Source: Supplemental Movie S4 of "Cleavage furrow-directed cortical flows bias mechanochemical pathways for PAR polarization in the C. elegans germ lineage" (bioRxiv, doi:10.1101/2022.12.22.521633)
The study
The authors examine how the PAR cell-polarity proteins become distributed in early C. elegans embryos, comparing the zygote with the cells born from its divisions.

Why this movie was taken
To follow PAR proteins when the kinase PKC-3 is blocked in the zygote and then allowed to work again around the time of division. Midsection confocal images of living, permeabilised embryos expressing mCherry::PAR-2 (a posterior PAR protein; left panels) and mNG::PAR-3 (an anterior PAR protein; right panels), both in greyscale. Top row: embryo with normal PKC-3. Bottom row: embryo with analog-sensitive PKC-3 (pkc-3AS), which the drug 1NA-PP1 inhibits. Zygotes were treated with 100 µM 1NA-PP1, which was washed out during furrow formation. The printed clock runs from 0.0 to 15.0 min; 31 frames, so about 0.5 min apart. Scale bar 10 µm.

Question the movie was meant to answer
Where are PAR-2 and PAR-3 found during and after the division in each embryo, and does their distribution change over time?

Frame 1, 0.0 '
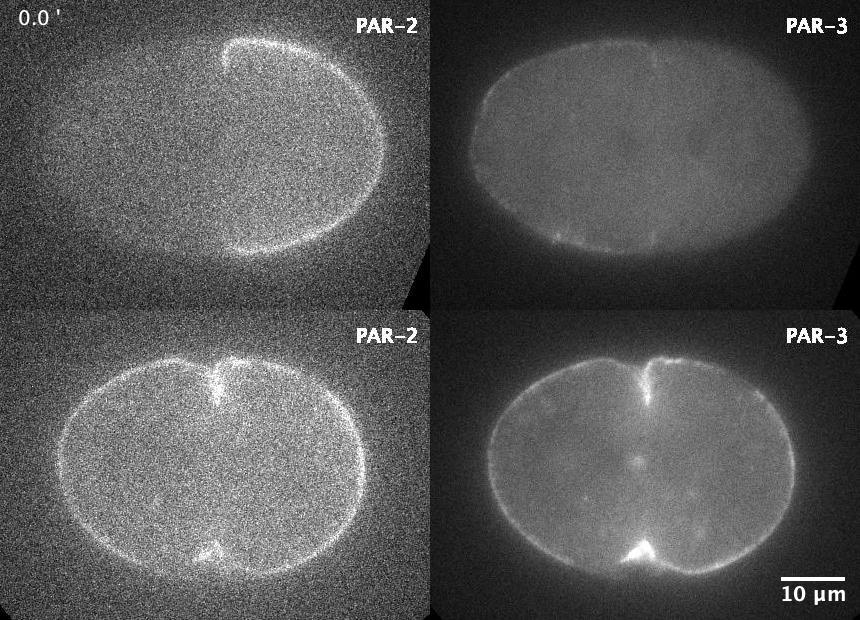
The one-cell C. elegans embryo divides along an axis set by two groups of PAR proteins that exclude each other from the cortex. Anteriorly, PAR-3 helps PAR-6 and the kinase PKC-3 load onto the membrane; PKC-3 phosphorylates PAR-2, which weakens its membrane binding. Posteriorly, PAR-2 recruits the kinase PAR-1, which phosphorylates PAR-3 and keeps it off. In a normal zygote this gives a larger anterior daughter, AB, and a smaller posterior germline daughter, P1.

In the embryo with normal PKC-3, which the drug should not inhibit, this pattern is intact as cytokinesis begins: PAR-2 lines the posterior cortex up to the new furrow, and PAR-3 lines the anterior half more faintly.

In the pkc-3AS embryo, PAR-2 and PAR-3 share the cortex around both halves, as expected if PAR-2 is no longer being driven off. Its furrow cuts in from both sides near mid-length, so both prospective daughters are inheriting both proteins. The strong furrow signal may partly reflect folded, closely apposed membranes.

Drug washout at this stage should let PKC-3 work again. The test is whether daughters born without PAR asymmetry keep the mixture, lose one protein, or sort the two into separate domains.

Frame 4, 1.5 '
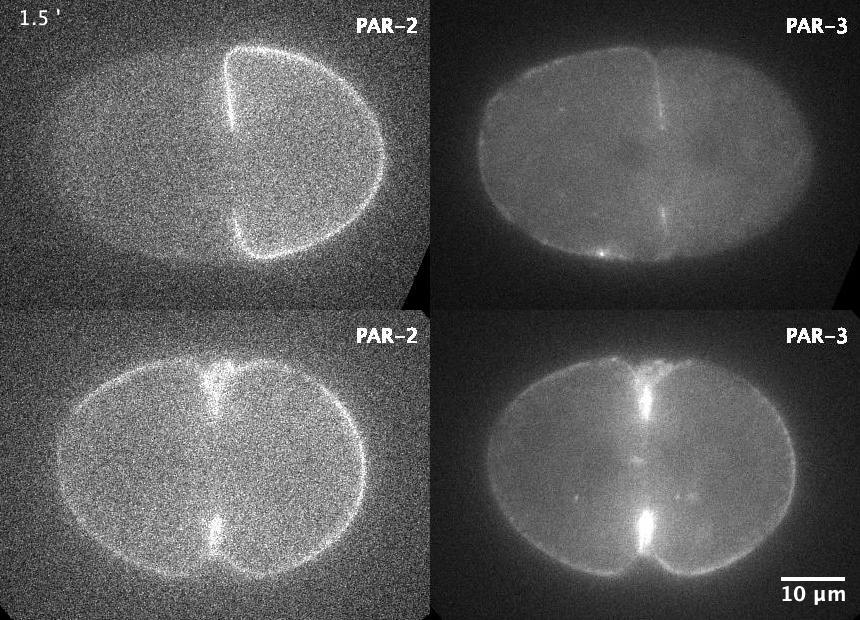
Both embryos are still in cytokinesis, and both are moving PAR-3 into the furrow. In the control, the furrow deepens from both sides but leaves a central gap. PAR-2 extends along it as part of the P1 cortex, while a thinner PAR-3 line is brightest at the two advancing tips. A large PAR-3 patch on AB's cortex also travels toward the furrow, closing from about 15 to 10 µm away, as expected if cortical flow carries it. The furrow's PAR-3 could sit on the AB face, the P1 face or both, because two membranes this close cannot be resolved here.

In the pkc-3AS embryo, PAR-3 progressively concentrates in both arms of the furrow while fading from the outer cortex, most clearly in the presumed anterior daughter. PAR-2 also enriches at the furrow, but less, and remains around both outer surfaces. Actomyosin flow toward the furrow is the likely carrier. In zygotes, flow moves PAR-2 and PAR-3 at similar speeds, and proteins that stay on the membrane longer, as PAR-3 oligomers do, pile up best (PMC10238861). Membrane folding adds signal but would not by itself explain the outer loss. This early separation is therefore not yet evidence that PKC-3 has recovered.

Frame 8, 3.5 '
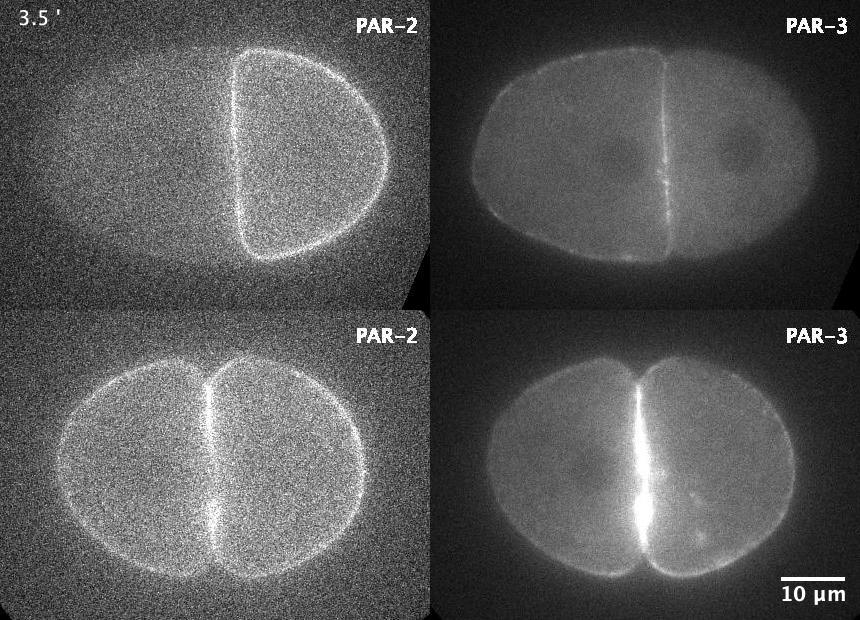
Both embryos finish cutting themselves in two, so each daughter is now left with its own share of PAR proteins. The control furrow closes at about 2.5 min. PAR-2 now rings all of P1, including its new face, while PAR-3 marks AB's cortex and the contact. Round zones lacking PAR-3 in each cell are probably re-forming nuclei, indicating mitotic exit.

In the pkc-3AS embryo, the furrow arms meet at about the same time, making near-equal daughters. PAR-3 fills the whole contact and stays faint on the outer cortex, fainter on the presumed anterior daughter. It remains concentrated after the folded furrow mouth has smoothed out, so folding alone cannot explain it; ingression and flow probably delivered much of it. Contact itself is an unlikely attractant, since slightly older embryos keep PAR-3 on contact-free surfaces.

PAR-2 still lines both outer surfaces and overlaps PAR-3 at the contact, so renewed exclusion by PKC-3 is not yet evident. If the kinase recovers, PAR-2 should leave the contact first.

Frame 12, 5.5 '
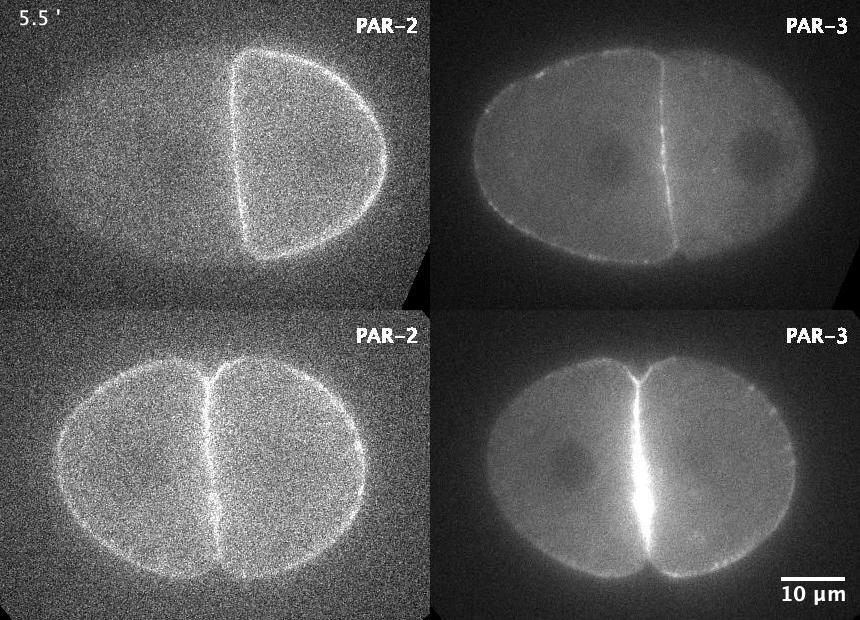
The pkc-3AS daughters still hold PAR-2 and PAR-3 mixed at their shared contact. One of the thick PAR-2 patches left by division loses about 30% of its signal over these two minutes, but PAR-2 rises slightly in the middle of the contact, so the total falls only about 10%. PAR-2 on the outer surfaces changes little and PAR-3 keeps the contact intensely loaded. This is mostly an evening-out, probably as the folded furrow relaxes and PAR-2 spreads along the new membranes. The contact is still brighter in PAR-2 than either outer cortex, but it contains two membranes, so each face probably carries about as much as free cortex or a little less.

A small early loss through recovering PKC-3 is possible, because eviction should begin where PAR-3 is densest, but clear exclusion is not yet visible.

In the control, PAR-2 still rings all of P1 at nearly unchanged strength, showing no repolarisation yet. Its nucleus enlarges, consistent with interphase growth, and AB's PAR-3 becomes more punctate, probably as oligomers reassemble after mitosis.

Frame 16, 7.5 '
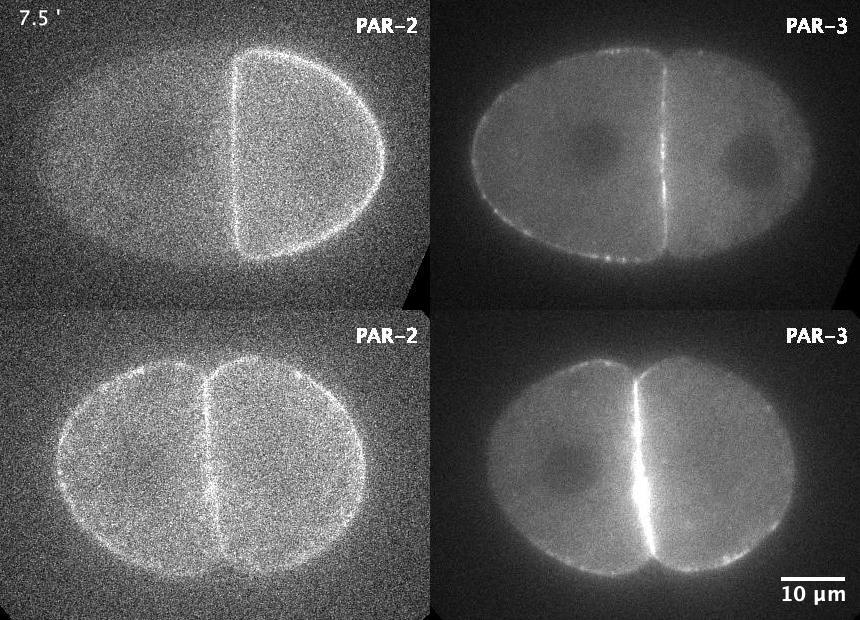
The pkc-3AS daughters now begin a clear loss of PAR-2 from their contact. The line becomes thin and patchy, about 30% weaker than when the daughters formed, while PAR-3 stays intense there. On the outer cortex PAR-2 persists but breaks into brighter stretches separated by weaker ones, probably as clusters form or PAR-2 concentrates locally on the membrane. This favours progressive eviction, as expected if PKC-3 is recovering, over the simple loss of a furrow fold, because the fold has already largely flattened. The separation is incomplete: PAR-2 remains at the contact, and small PAR-3 clusters remain on the outer cortex.

Control P1 shows an early bias at the same time: PAR-2 on its AB-facing side dims by about a fifth while its outer, posterior cortex does not, though PAR-2 still encircles the cell. PAR-3 at the contact grows stronger over these two minutes. This probably marks the start of P1's own repolarisation, with anterior PARs on its AB-facing side driving PAR-2 off, but the contact's PAR-3 cannot be assigned to one cell. AB's PAR-3 clusters become more distinct and its nucleus enlarges, consistent with interphase.

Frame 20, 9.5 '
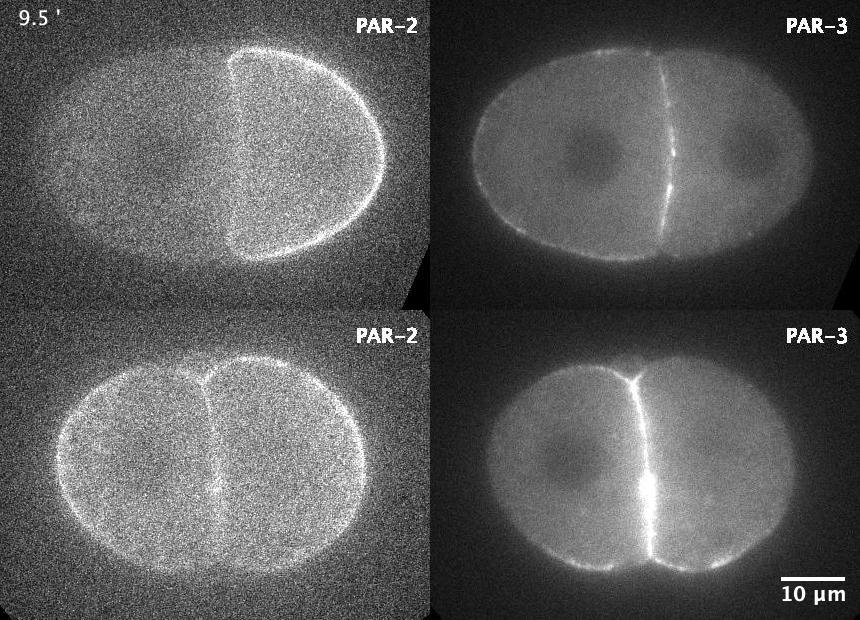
The pkc-3AS daughters now look polarised as near mirror images, each with PAR-3 toward the contact and PAR-2 toward its far pole. PAR-2 at the contact drops to about half its level at division, and its patchy outer signal gives way to smoother crescents over the two poles. PAR-3 fills the contact and extends onto some neighbouring flanks, where PAR-2 is weak; one flank of the other daughter shows the reverse. This complementarity supports renewed exclusion, probably through recovering PKC-3, with flow toward the contact possibly helping. Sorting remains incomplete: a PAR-2 spot persists where PAR-3 is densest, perhaps in leftover folded or crowded membrane. A small round body, probably a polar body, comes into view at the mouth of the contact, so the embryo may have turned slightly and part of the flank change could come from that.

Control P1 now repolarises clearly. PAR-2 falls to less than half on its AB-facing cortex while strengthening slightly posteriorly, confirming the earlier bias. The contact begins bowing into P1, probably because cortical tension or internal pressure differs between the cells; the pkc-3AS contact also starts to curve. Both control nuclei remain visible, so this precedes their next division. Daughters of the unpolarised zygote can therefore build asymmetry they did not inherit as separate domains.

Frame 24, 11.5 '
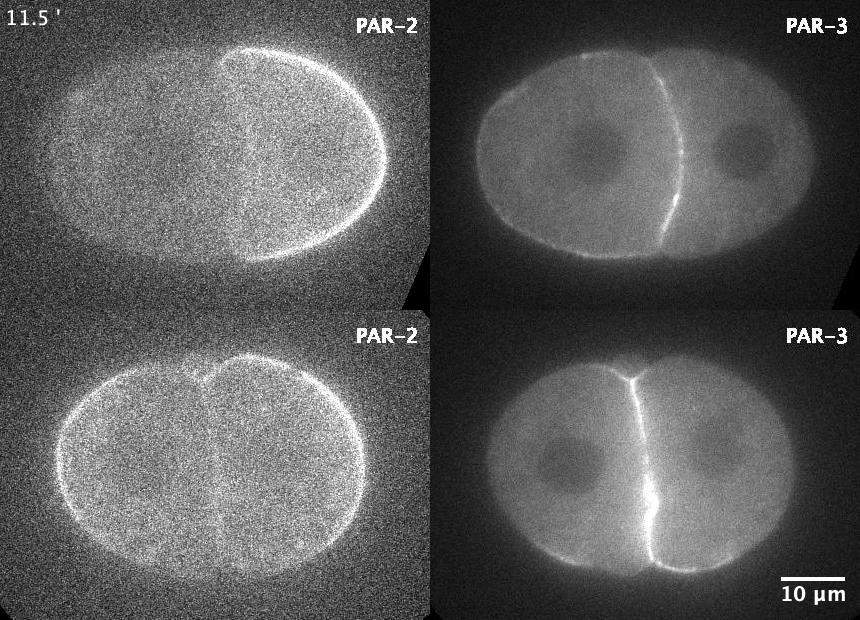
Both daughters of the pkc-3AS zygote are consolidating their new polarity, and PAR-2 now builds up at the poles as it leaves the contact. The contact line falls to about a quarter of its level at division, and the spot that lingered where PAR-3 is densest fades too, so that spot was slow to clear rather than permanently protected. PAR-2 over the pole and flank of the presumed posterior daughter grows stronger, which argues against bleaching and for continued local exclusion by recovering PKC-3, with released PAR-2 probably rebinding where PAR-3 is scarce. The boundaries are not identical: PAR-3 extends from the contact along one flank of that daughter, while PAR-2 still reaches close to the contact on its opposite flank. PAR-3 at the contact itself has begun to weaken.

In the control, P1 refines its domain as PAR-2 fades further on the AB-facing side and starts to withdraw from the corners beside AB, leaving a sharper posterior crescent. The contact bows further into P1, by about 3 µm. The pkc-3AS contact also curves, but by less than 2 µm. PAR-3 along the control contact and on AB loses many distinct puncta and becomes smoother, perhaps because oligomers disassemble as AB nears mitosis, as PLK-1 promotes in zygotes (PMC7859328). Both control nuclei remain visible as clear zones, so division has not visibly begun.

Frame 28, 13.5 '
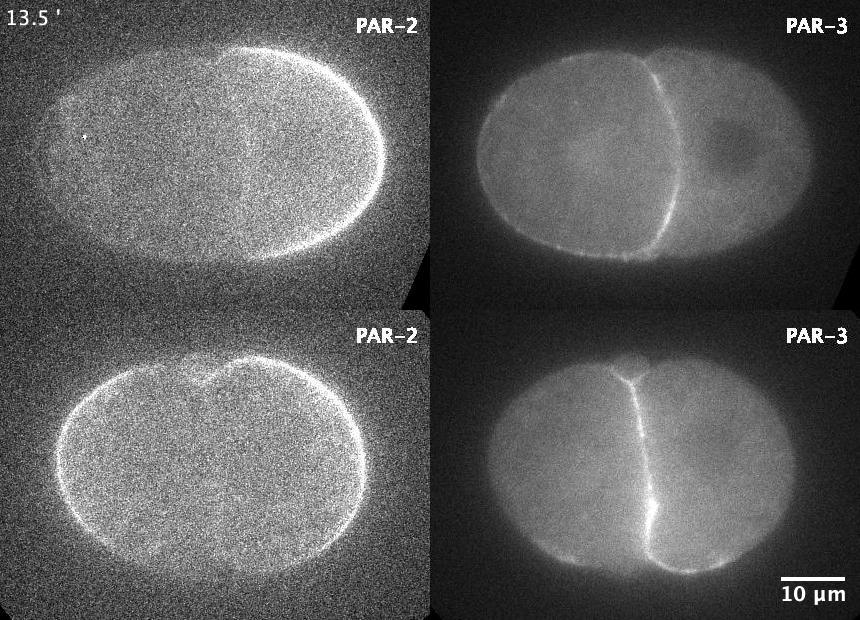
The control's AB cell now enters mitosis ahead of P1. AB's PAR-3-poor nucleus fades at 12.0 min and is gone by 12.5, and a slightly brighter central zone replaces it, consistent with nuclear envelope breakdown and spindle assembly rather than drift out of focus. P1's nucleus persists, showing the normal delay, which other work links to P1's smaller size (PMC7972452) and to PAR-dependent partitioning of cell-cycle regulators such as PLK-1 (PMC7859328). PAR-3 on AB's cortex and the contact becomes more even, supporting mitotic oligomer disassembly.

The pkc-3AS daughters lose their nuclei almost together, the presumed anterior one leading by about half a minute. Both are clear at 12.5 min; the first is fading at 13.0 and gone at 13.5, when the second is only faintly visible. This near-synchrony is expected if the unpolarised zygote gave them similar sizes and cell-cycle regulators, and PKC-3-inhibited zygotes in other work also give daughters that divide simultaneously (PMC5563072).

These daughters have polarised before dividing. PAR-2 at their contact now merges with the cytoplasmic background while both poles brighten further. PAR-3 remains highest at the contact but is clearly thinning. Late repolarisation therefore does not visibly restore the full AB–P1 timing difference.

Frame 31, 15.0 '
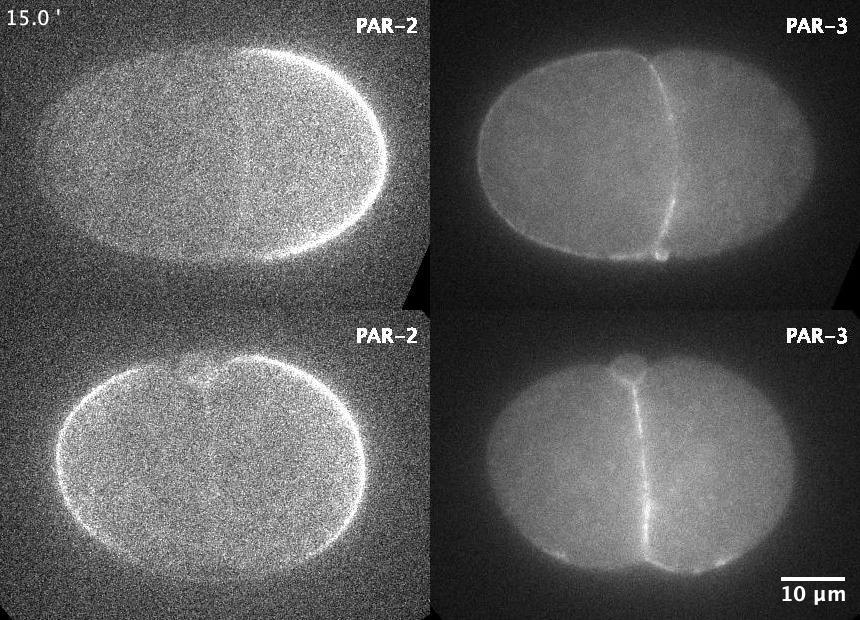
Control P1 now follows AB into mitosis. Its PAR-3-poor nucleus is sharp at 14.0 min, faint at 14.5 and gone by 15.0, putting nuclear envelope breakdown about 2.5 min after AB's. In the pkc-3AS embryo, both daughters show diffuse brighter central zones, probably spindle regions, which appear in the same order and with the same half-minute lag as the loss of the nuclei. That short lag supports near-equal inheritance of cell-cycle regulators.

Polarity persists into mitosis. P1 keeps its posterior PAR-2 crescent, and both pkc-3AS daughters keep strong PAR-2 over their far poles, with only a trace at the contact. PAR-3 remains highest at that contact, although its thick patch thins and its flank signal weakens, probably through mitotic oligomer disassembly, with bleaching or membrane relaxation possibly contributing.

The unpolarised zygote's daughters thus sorted an inherited mixture into opposing domains after drug washout. Restored PKC-3 activity is the likely cause, but was not measured directly here. In other work, embryos kept in the drug held PAR-2 uniform through the next division, while washout usually polarised at least one daughter (PMC9391946). No second furrow forms here, so inheritance of these domains remains untested in this embryo.

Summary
PAR-3 helps load PKC-3 onto the anterior cortex, where PKC-3 drives PAR-2 off; posterior PAR-2 recruits PAR-1, which excludes PAR-3. In the control, these domains already exist at 0.0 min, and division gives AB the PAR-3 cortex and P1 the PAR-2 cortex, with PAR-3 also gathering at the furrow tips. PAR-2 encircles P1 at 3.5 min, begins to weaken beside AB by 7.5, is below half there by 9.5 and forms a posterior crescent by 11.5.

The pkc-3AS zygote instead starts division with both proteins around its cortex and makes near-equal daughters. PAR-3 gathers in the furrow by 1.5 min, probably through cortical flow, and fills the contact by 3.5. PAR-2 shares that contact almost undiminished at 5.5, is about 30% lower by 7.5 and half gone by 9.5, while it later strengthens over both outer poles. The result is mirror-image polarity by 9.5 that sharpens by 11.5, as expected if PKC-3 recovers after washout. AB loses its nucleus by 12.5 min and P1 by 15.0; the pkc-3AS daughters lose theirs about half a minute apart, near 13.0–14.0. PAR-2 polarity persists, while PAR-3 at the contact thins.

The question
The movie clearly shows where the proteins go. In the control, PAR-2 and PAR-3 occupy opposite halves at 0.0 min; PAR-2 surrounds P1 at 3.5, then retreats to its posterior cortex by 11.5, while PAR-3 stays on AB and the contact. In the pkc-3AS embryo, they overlap at 0.0 and still share the contact at 5.5. PAR-2 there weakens from 7.5, is down to about a quarter at 11.5 and a trace at 15.0, leaving PAR-3 at the contact and PAR-2 over both outer poles. Daughters can therefore polarise without inheriting separate domains. The cause is only partly answered here: PKC-3 activity is not measured, no embryo kept in drug is shown, and each condition has one embryo. Other work found that PAR-2 stays uniform when the drug is kept (PMC9391946), which supports PKC-3 recovery as the cause.

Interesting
1. PAR-3 concentrates in the pkc-3AS furrow before PAR-2 leaves, and in the control a PAR-3 patch on AB moves several micrometres toward the furrow. Cytokinetic flow may provide the spatial cue and recovering PKC-3 the later exclusion. Moderate confidence. Test by imaging myosin with PAR-3, acutely weakening flow during cytokinesis, and varying washout time.

2. The pkc-3AS daughters enter mitosis about 0.5 min apart although they have polarised, while P1 trails AB by about 2.5 min. Timing may depend on size and regulators set at division, or mirror-image polarity may simply give both cells similar timing. The near-synchrony is fairly certain in this embryo; its cause is not. Test by measuring PLK-1, daughter volumes and nuclear envelope breakdown in many embryos.

3. PAR-2 at the contact falls to half at almost the same time in both embryos, near 9 min, although only one had its PKC-3 blocked. Either kinase recovery happens to match P1's schedule, or cell-cycle stage sets when a daughter can clear PAR-2 beside its PAR-3. The match is clear here, but low confidence beyond one embryo each. Test by washing out the drug at different times and asking whether clearance follows the washout or the cell cycle.

